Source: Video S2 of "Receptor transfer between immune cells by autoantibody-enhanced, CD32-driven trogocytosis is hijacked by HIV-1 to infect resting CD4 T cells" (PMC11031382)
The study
The authors co-culture donor cells with CD4 T cells and ask whether, and how, surface receptors pass between them, and what the Fc-gamma receptor CD32 and antibodies do in this.

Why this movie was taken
To follow donor-target contacts live. Donors are 293T cells transiently expressing CD32B-GFP (green, the receptor). Targets are SupT1 T cells expressing LifeAct-mCherry (magenta, F-actin label). According to the matching figure, the medium was IgG-depleted and antibody PGT151 was added. Spinning-disc stacks (0.5 µm z-steps, 80 s per stack, 4 h in total) were taken at low light and restored by machine learning. Single 3D view: green is segmented from background; magenta is a maximum projection along the viewing direction, so depth is hard to judge. Green objects centred within 800 nm of the coverslip were removed. The view changes between first and last frames. The printed clock runs from 0:00:15 to 0:00:43, which does not fit 80 s per stack if read as h:min:s; real times are uncertain. Grid spacing is not stated.

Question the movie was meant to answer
How do the green donor cells and magenta T cells behave and interact over time, and does the distribution of green signal change?

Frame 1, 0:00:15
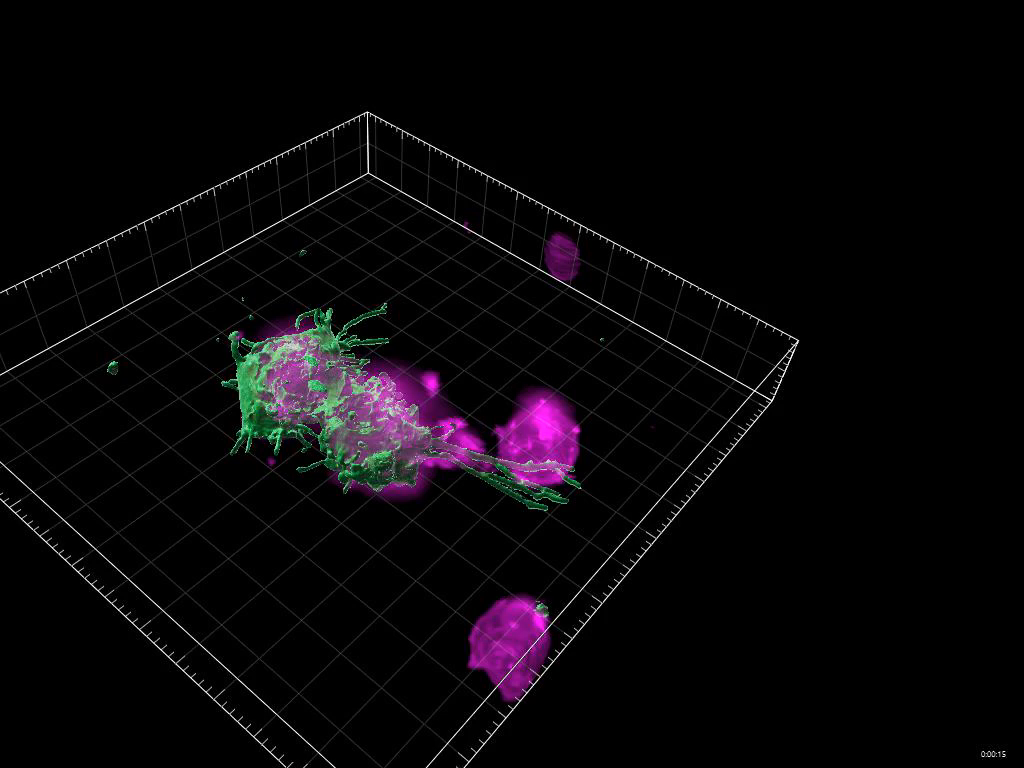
CD32B is an inhibitory Fc-gamma receptor that binds the Fc part of IgG, especially IgG in complexes. Here 293T cells carry it fused to GFP, so the tag outlines their plasma membrane. The SupT1 targets carry only LifeAct-mCherry, which marks their F-actin, so GFP on a T cell would suggest membrane or receptor taken from a donor. In other systems, lymphocytes acquire such patches by trogocytosis, pulling membrane off a partner at a tight contact, or from vesicles and broken protrusions. With serum IgG depleted and PGT151 added, the experiment asks how transfer proceeds when that antibody is the main IgG available.

At this point, CD32B-GFP covers adjoining donor cells: a compact, spread one with many short, filopodia-like projections and a rounded, knobbly one holding a bundle of long, straight processes that passes a rounded T cell with bright actin patches. These are most likely retraction fibres, because in the companion overview they stay stretched for the preceding 20 min while this donor is rounded, then elongates and pinches into blebbing lobes, probably by dividing. Retraction fibres keep a rounded mitotic cell anchored (PMC7614879). Other LifeAct signal overlaps the donors, so T cells may lie against, above or beneath them. A more distant T cell has a CD32B-GFP fragment at its edge, and a few fragments lie apart from the donors. Some receptor-bearing membrane has therefore already been shed, but one frame cannot show its origin.

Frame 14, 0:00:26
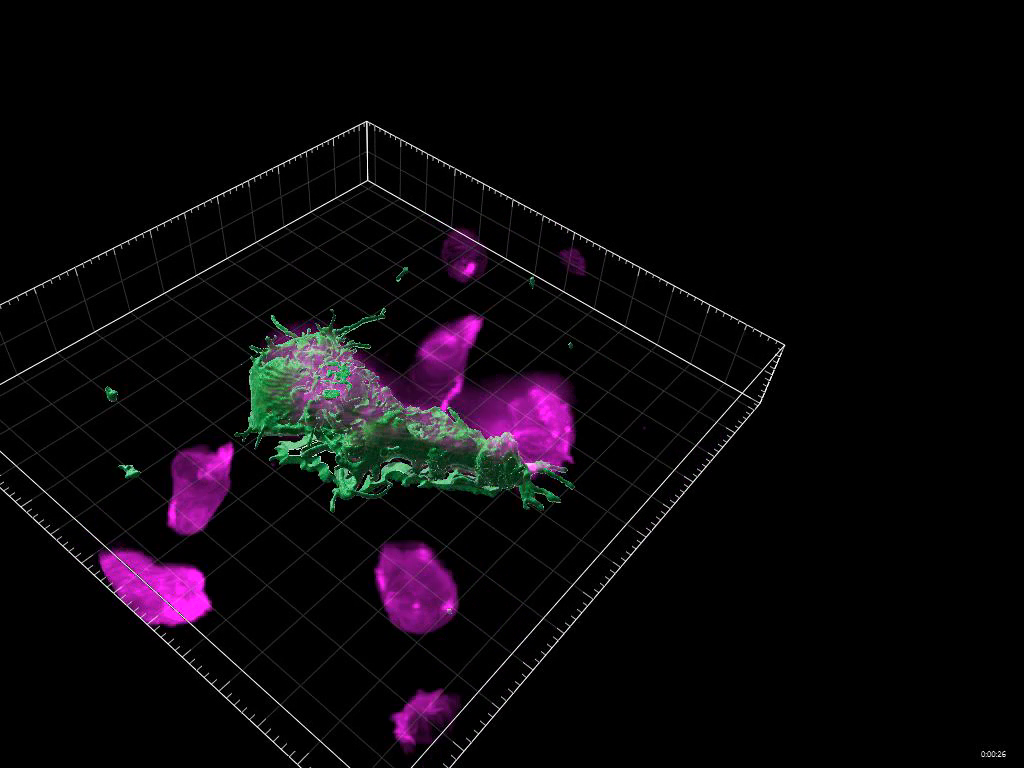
The rounded donor re-spreads along its long processes. It starts to lengthen about midway through these roughly 13 minutes, and within about 5 minutes CD32B-GFP-bearing membrane covers most of the former bundle, with only short fingers at the tip. This fits the behaviour of daughter cells, which re-spread along the retraction fibres of their mother to reoccupy her footprint (PMC7614879), and argues against tethers pulled by a T cell; that this donor has just divided remains probable rather than proven. The ruffled folds along its base appear all at once in the last stack, so they are probably thin basal membrane that escaped the filter.

SupT1 cells move and reshape faster, and more enter the field. Strong LifeAct signal overlaps the lengthening donor before the final spread. By the end a T cell keeps its broad side against the donor while a thin, uropod-like tail points away; the bright line on its donor side is an F-actin ridge within the cell. The T cell near the field edge parts from its larger CD32B-GFP fragment, but a tiny speck, first seen on its opposite margin while the fragment was still there, travels with it through most of its reshaping. This suggests attachment or uptake, though its source remains unseen. The donors keep most of the receptor.

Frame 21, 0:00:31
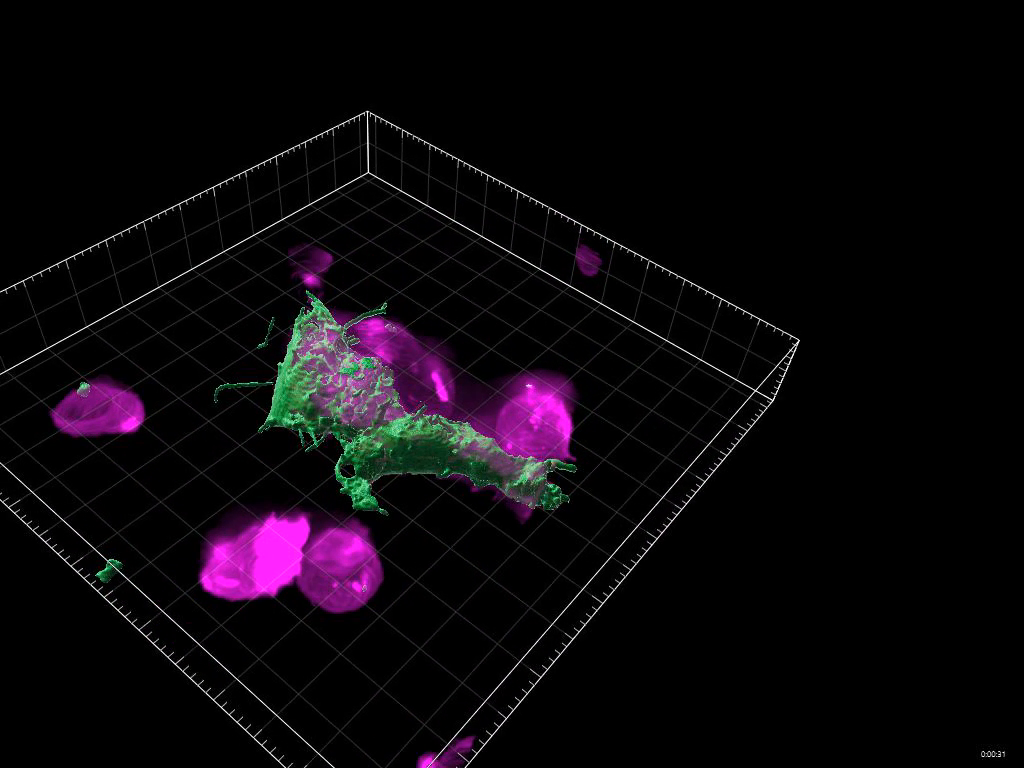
The T cells keep scanning their surroundings, and the tiny CD32B-GFP speck on one of them stays with it as it moves and reshapes over about 8 minutes, usually close to the same bright F-actin spot. It lies within or at the cell's outline in this view and from above in the companion overview, so it is very probably attached or internalised. That cell then meets a T cell with a strongly LifeAct-positive end, probably a T cell-T cell contact. Another T cell crawls in front of a nearly stationary receptor-bearing fragment and seems to overlap it, but from above they stay about half a cell width apart, so this is superposition and not capture.

The T cell behind the donors rounds up, then stretches an F-actin-rich end along the compact lobe until it reaches the short donor fingers there, so its donor contact is renewed and not abandoned. Meanwhile that lobe becomes angular and extends thin processes, consistent with renewed spreading or traction. The basal folds vanish in a single stack, as expected if they were a filtering effect; the narrower arm persists, and donors retain most CD32B-GFP.

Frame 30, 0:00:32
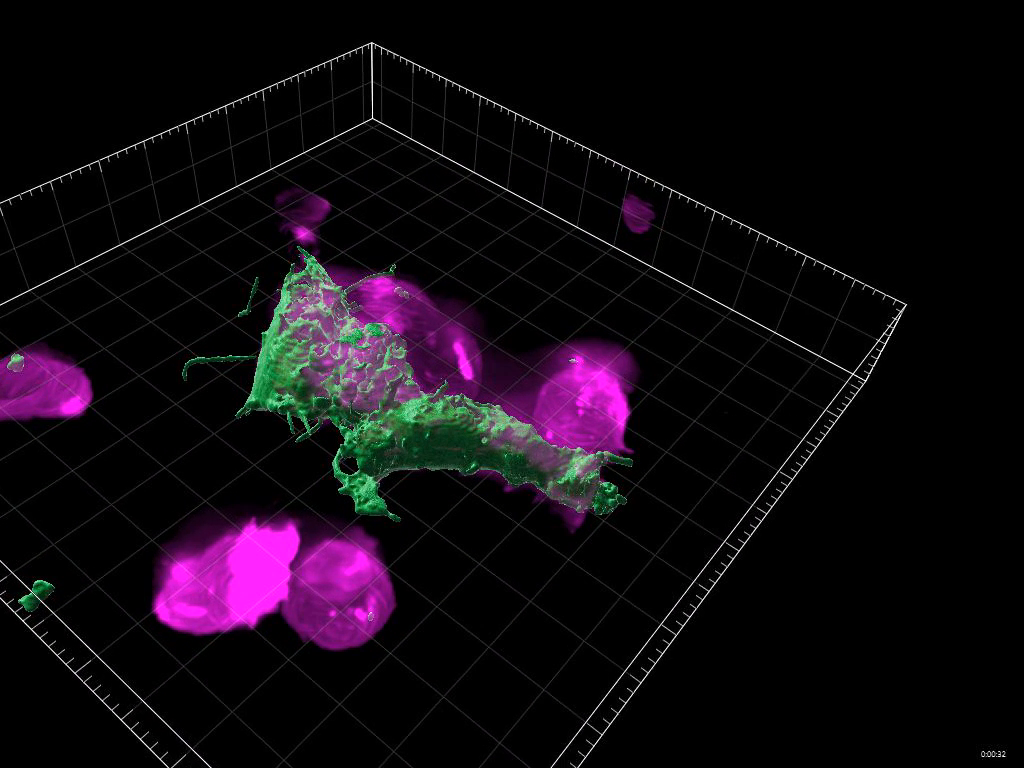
The cells did not change: donor fingers, T cell outlines and bright F-actin patches all keep their form while the view moves closer. This is one moment of the recording seen from a moving viewpoint, so the stillness does not show that the contacts are stable or the T cells have stopped crawling.

The closer view shows how unevenly CD32B-GFP is divided. The donors hold nearly all of it, and small specks seem to lie on several T cells. Only one of these associations survives a second viewing angle: the speck on the rounder cell of the T cell pair, next to an F-actin-rich patch, also falls within that cell from above in the companion overview. It probably represents a small piece of captured donor membrane or a vesicle, although its capture is not seen here. The specks over the elongated cell behind the compact lobe and over the rounded cell beside the arm, and the larger fragment over the outlying T cell, have no counterpart on those cells from above, where free fragments lie beyond them. They are probably loose receptor-bearing debris seen through or past the cells.

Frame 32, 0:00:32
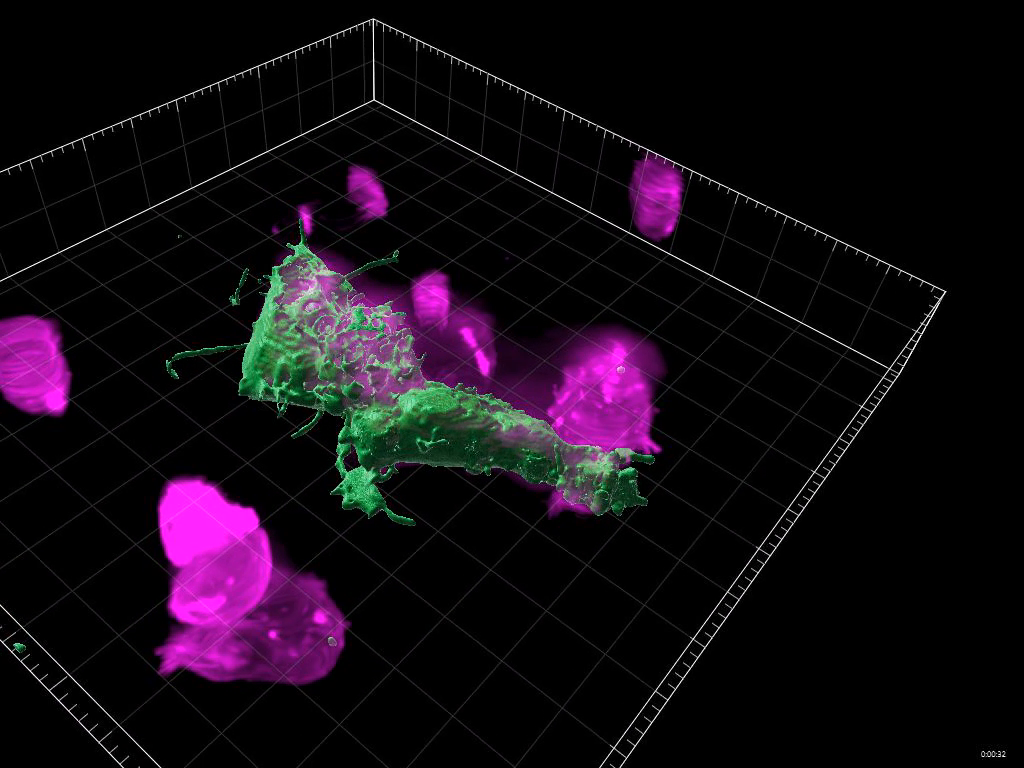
The T cells remodel quickly, within one 80-second step, while the donors mostly hold their shape. In the T cell pair, the strongly LifeAct-positive region and the dimmer rounded outline beside it belong to one cell, as the companion overview shows more clearly. That cell bends and swings its F-actin-rich front toward the donors, with its dimmer body trailing, so it is probably turning to crawl that way. Its partner, carrying the CD32B-GFP speck, changes from round to elongated, with a ruffled, probably protrusive end opposite the speck. The speck keeps its place near the margin through this change, in both views, which strengthens the case that it is attached or internalised.

The rounded T cell beside the donor arm becomes more punctate in F-actin. The speck drawn over it is free material beyond the cell, since from above a fragment lies clear of its outline. The outlying T cell also rounds up and parts from the larger fragment it had seemed to touch, which fits chance overlap.

The donor arm's tip widens and a side process lengthens, consistent with continued local protrusion. The donors still hold nearly all the CD32B-GFP.

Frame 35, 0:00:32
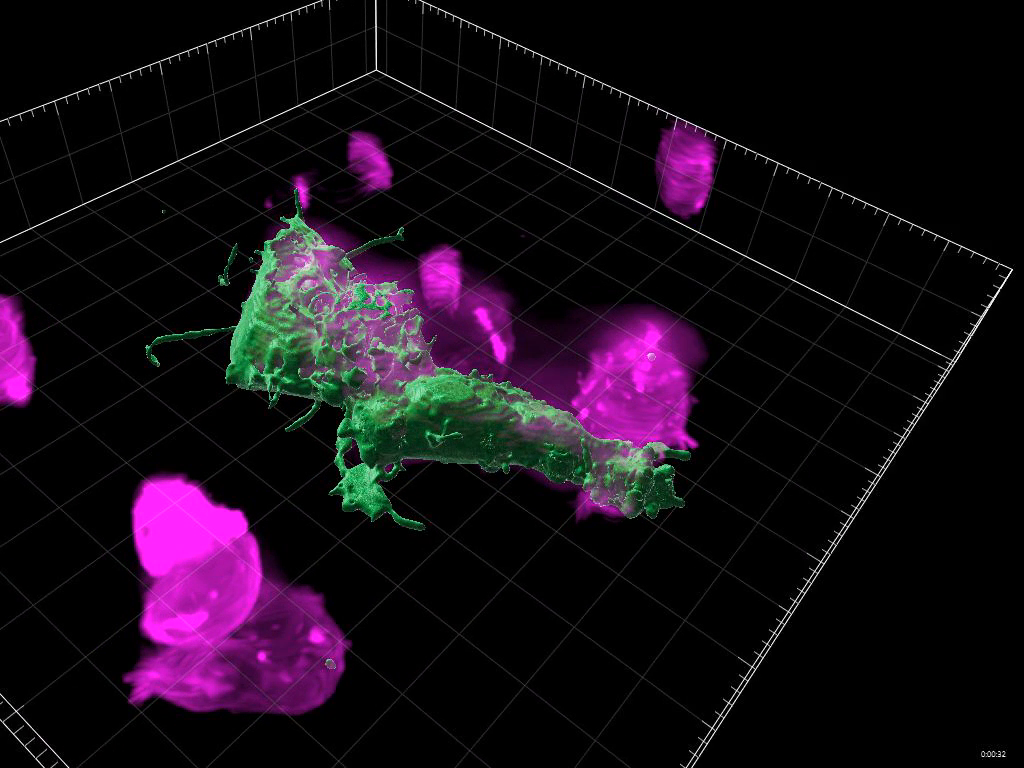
The donors and T cells show no change in shape or contacts here; the view only moves closer on a single moment of the recording. The donor fingers, the arm's tip, the T cell outlines and the F-actin patches keep the same arrangement, so the stillness says nothing about how long contacts last.

A CD32B-GFP speck keeps its place near F-actin patches on the elongated T cell. That fits attachment or uptake, but adds no new evidence while the cells are still. The speck over the rounded cell beside the donor arm is probably material beyond that cell. In the T cell pair, the other cell is strongly polarised: intense F-actin fills the end nearer the donors, and an F-actin-rich crescent marks the trailing body where it meets the elongated cell, perhaps cortex at that contact. Such a front is probably its leading edge, although it may also express more LifeAct-mCherry overall. A separate receptor-bearing fragment lies clear of any T cell before leaving the view, so some of this material remains unattached to a visible T cell.

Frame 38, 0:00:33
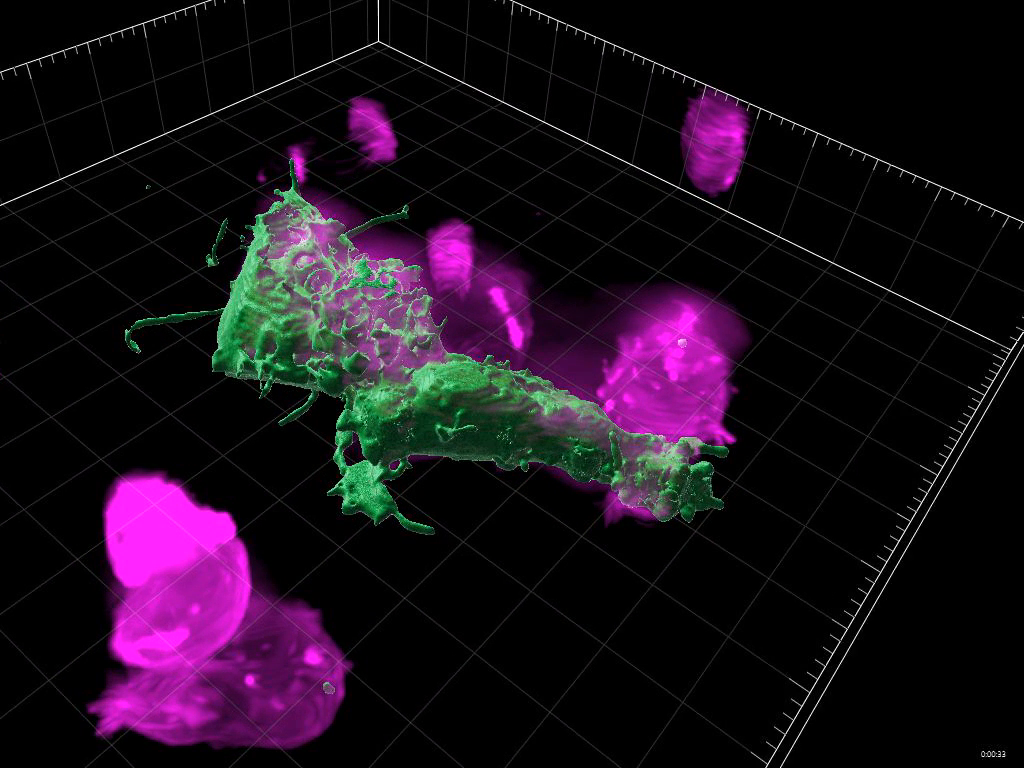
The donors and T cells again hold still because the view closes in on the same moment of the recording. The T cell pair keeps its arrangement, including the F-actin-rich crescent, and the donor's fingers and the arm's branched side process are unchanged. This says nothing about how durable the contacts are.

The elongated T cell carries its CD32B-GFP speck while visibly separated from the donors, with no resolved receptor-bearing process linking them. If the speck is attached or internalised, holding it does not require a continuing donor contact, as expected for detached membrane or vesicles; a tether too thin or dim to be segmented remains possible. The long, hooked donor process ends away from any visible T cell, so at least some of these extensions are probably not being pulled by one.

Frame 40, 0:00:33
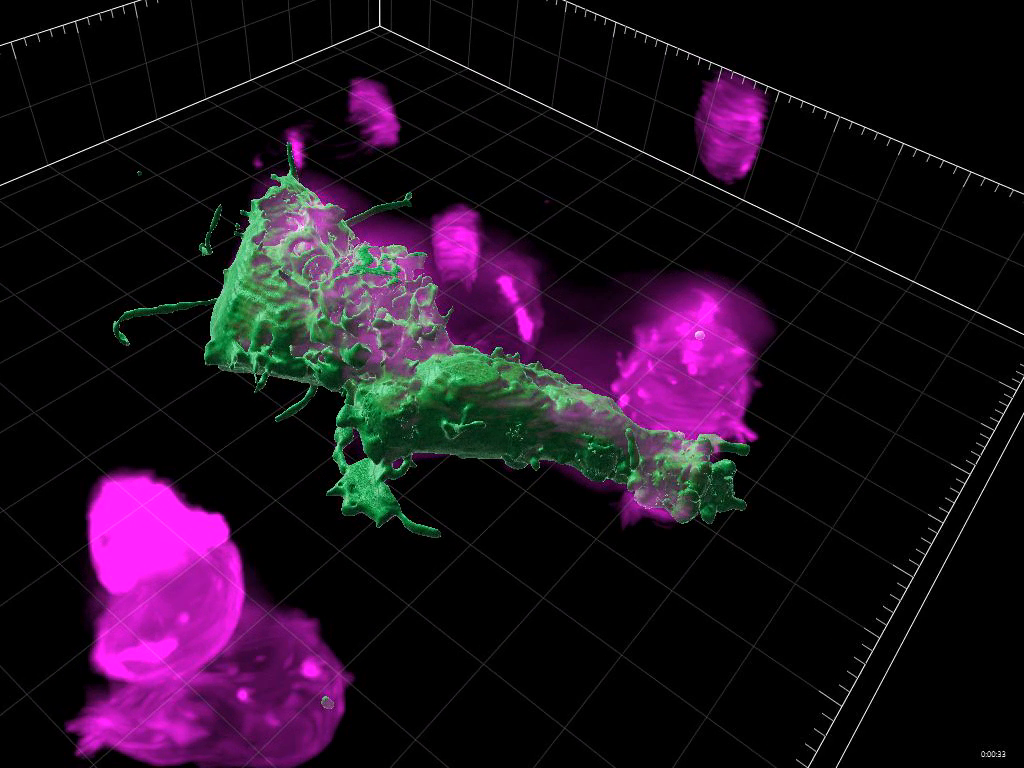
The donors and T cells again show no change in shape or contacts. The same moment is shown while the view moves closer, so this stillness says nothing about how long contacts last or how fast receptor moves. The CD32B-GFP speck stays on the elongated T cell, which adds no new evidence for uptake; the one drawn over the rounded cell beside the donor arm is probably free material beyond it.

The arm's tip remains the best candidate here for a direct donor-T cell contact. From this side a donor process meets the rounded T cell, and from above, in the companion overview, a CD32B-GFP-bearing finger lies across the same cell. Overlap from two directions makes real contact likely, so the T cell could take up receptor there, though none is seen leaving the finger. The LifeAct signal on the other side of the tip belongs to a second T cell lying along or under the arm. The F-actin-rich bar behind the donors lies inside a rounded T cell and is not aligned with a donor edge, so it is probably a cortical ridge rather than a donor synapse.

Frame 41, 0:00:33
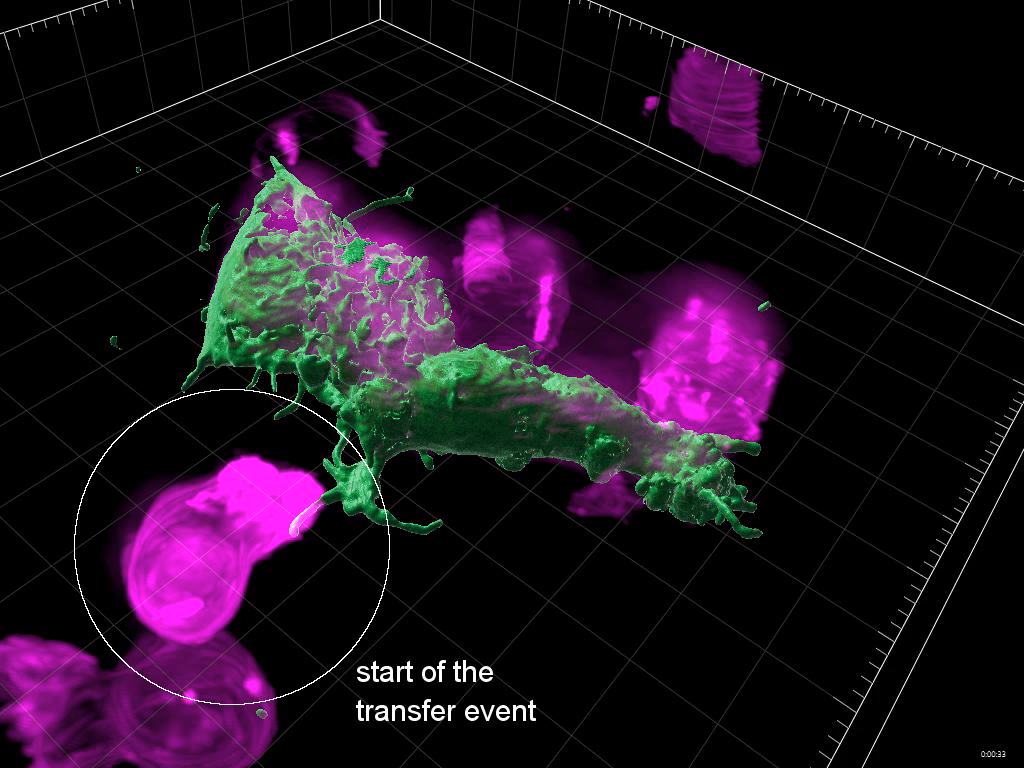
A T cell now reaches a donor process, opening what the movie's label calls the "start of the transfer event". In one 80-second step its F-actin-rich front swings toward the donor's nearly stationary branched side process and closes most of the gap, while its rounded body follows. A new finger of CD32B-GFP-bearing membrane runs from that process onto the front. The companion overview shows the same finger lying along the front from above, so overlap from two directions makes real contact likely. The F-actin-rich front probably pushes or grips there, and could pull membrane off as in trogocytosis. The finger is still continuous with the donor, so this shows contact beginning, not completed transfer.

The donor's long hooked process disappears, but a fragment remains near its former tip. It probably broke or thinned below detection; breakage would explain some free receptor-bearing fragments. The speck-carrying T cell rounds up with a speck still at its margin, close to the rear of the advancing cell.

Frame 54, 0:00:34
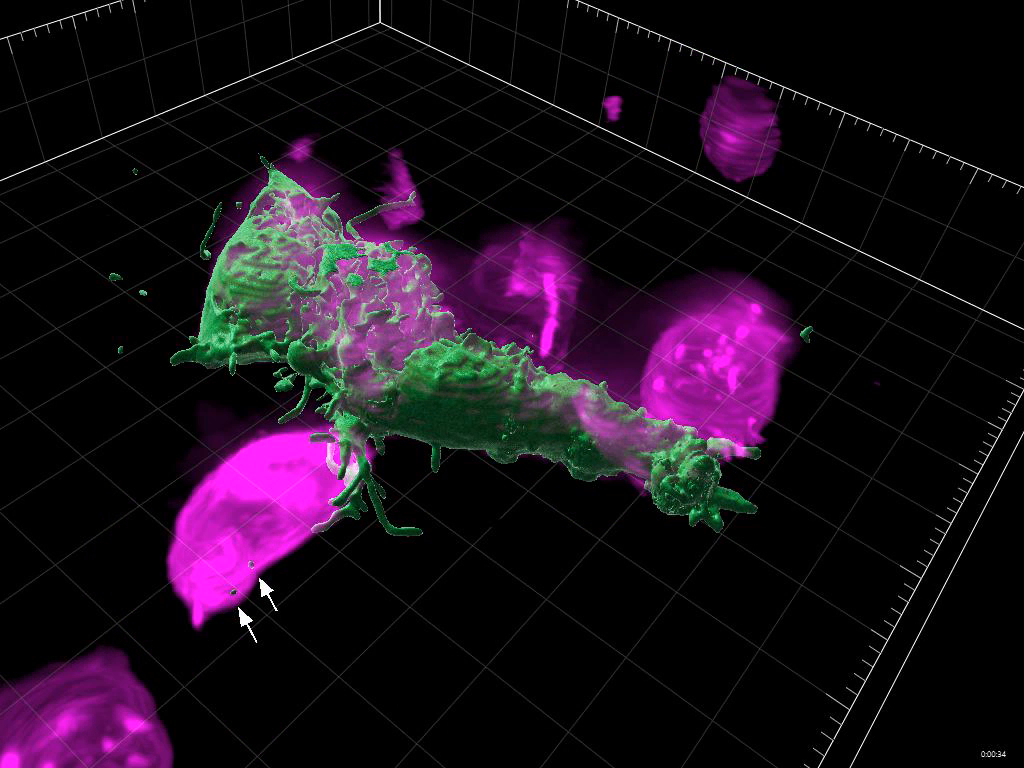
The T cell tightens its contact with the donor and now carries what may be its first transferred receptor. Within one 80-second step, its F-actin-rich front and rounded body merge into one smooth, elongated cell. Its broad front overlaps the donor's side process, which has rearranged into several CD32B-GFP-bearing fingers lying across it, while a narrow, uropod-like tip points away.

Two tiny CD32B-GFP specks, marked by arrows, appear near that rear, with no resolved link to the donor. The companion overview also places both at the rear margin, so they are probably on the cell and not merely in front of it. The T cell may have pinched off membrane at the front, with cortical actin flow carrying it rearward; in antibody-coated B cells, surface antibody gathers at the uropod (PMC3022012). However, neither detachment nor rearward travel is seen, and such a journey would have to fit between two stacks. The specks could instead have come from the speck-carrying T cell, which touched this end just before and whose own speck is not resolved now, or been hidden earlier. The donor keeps nearly all its receptor, so any transfer is small.

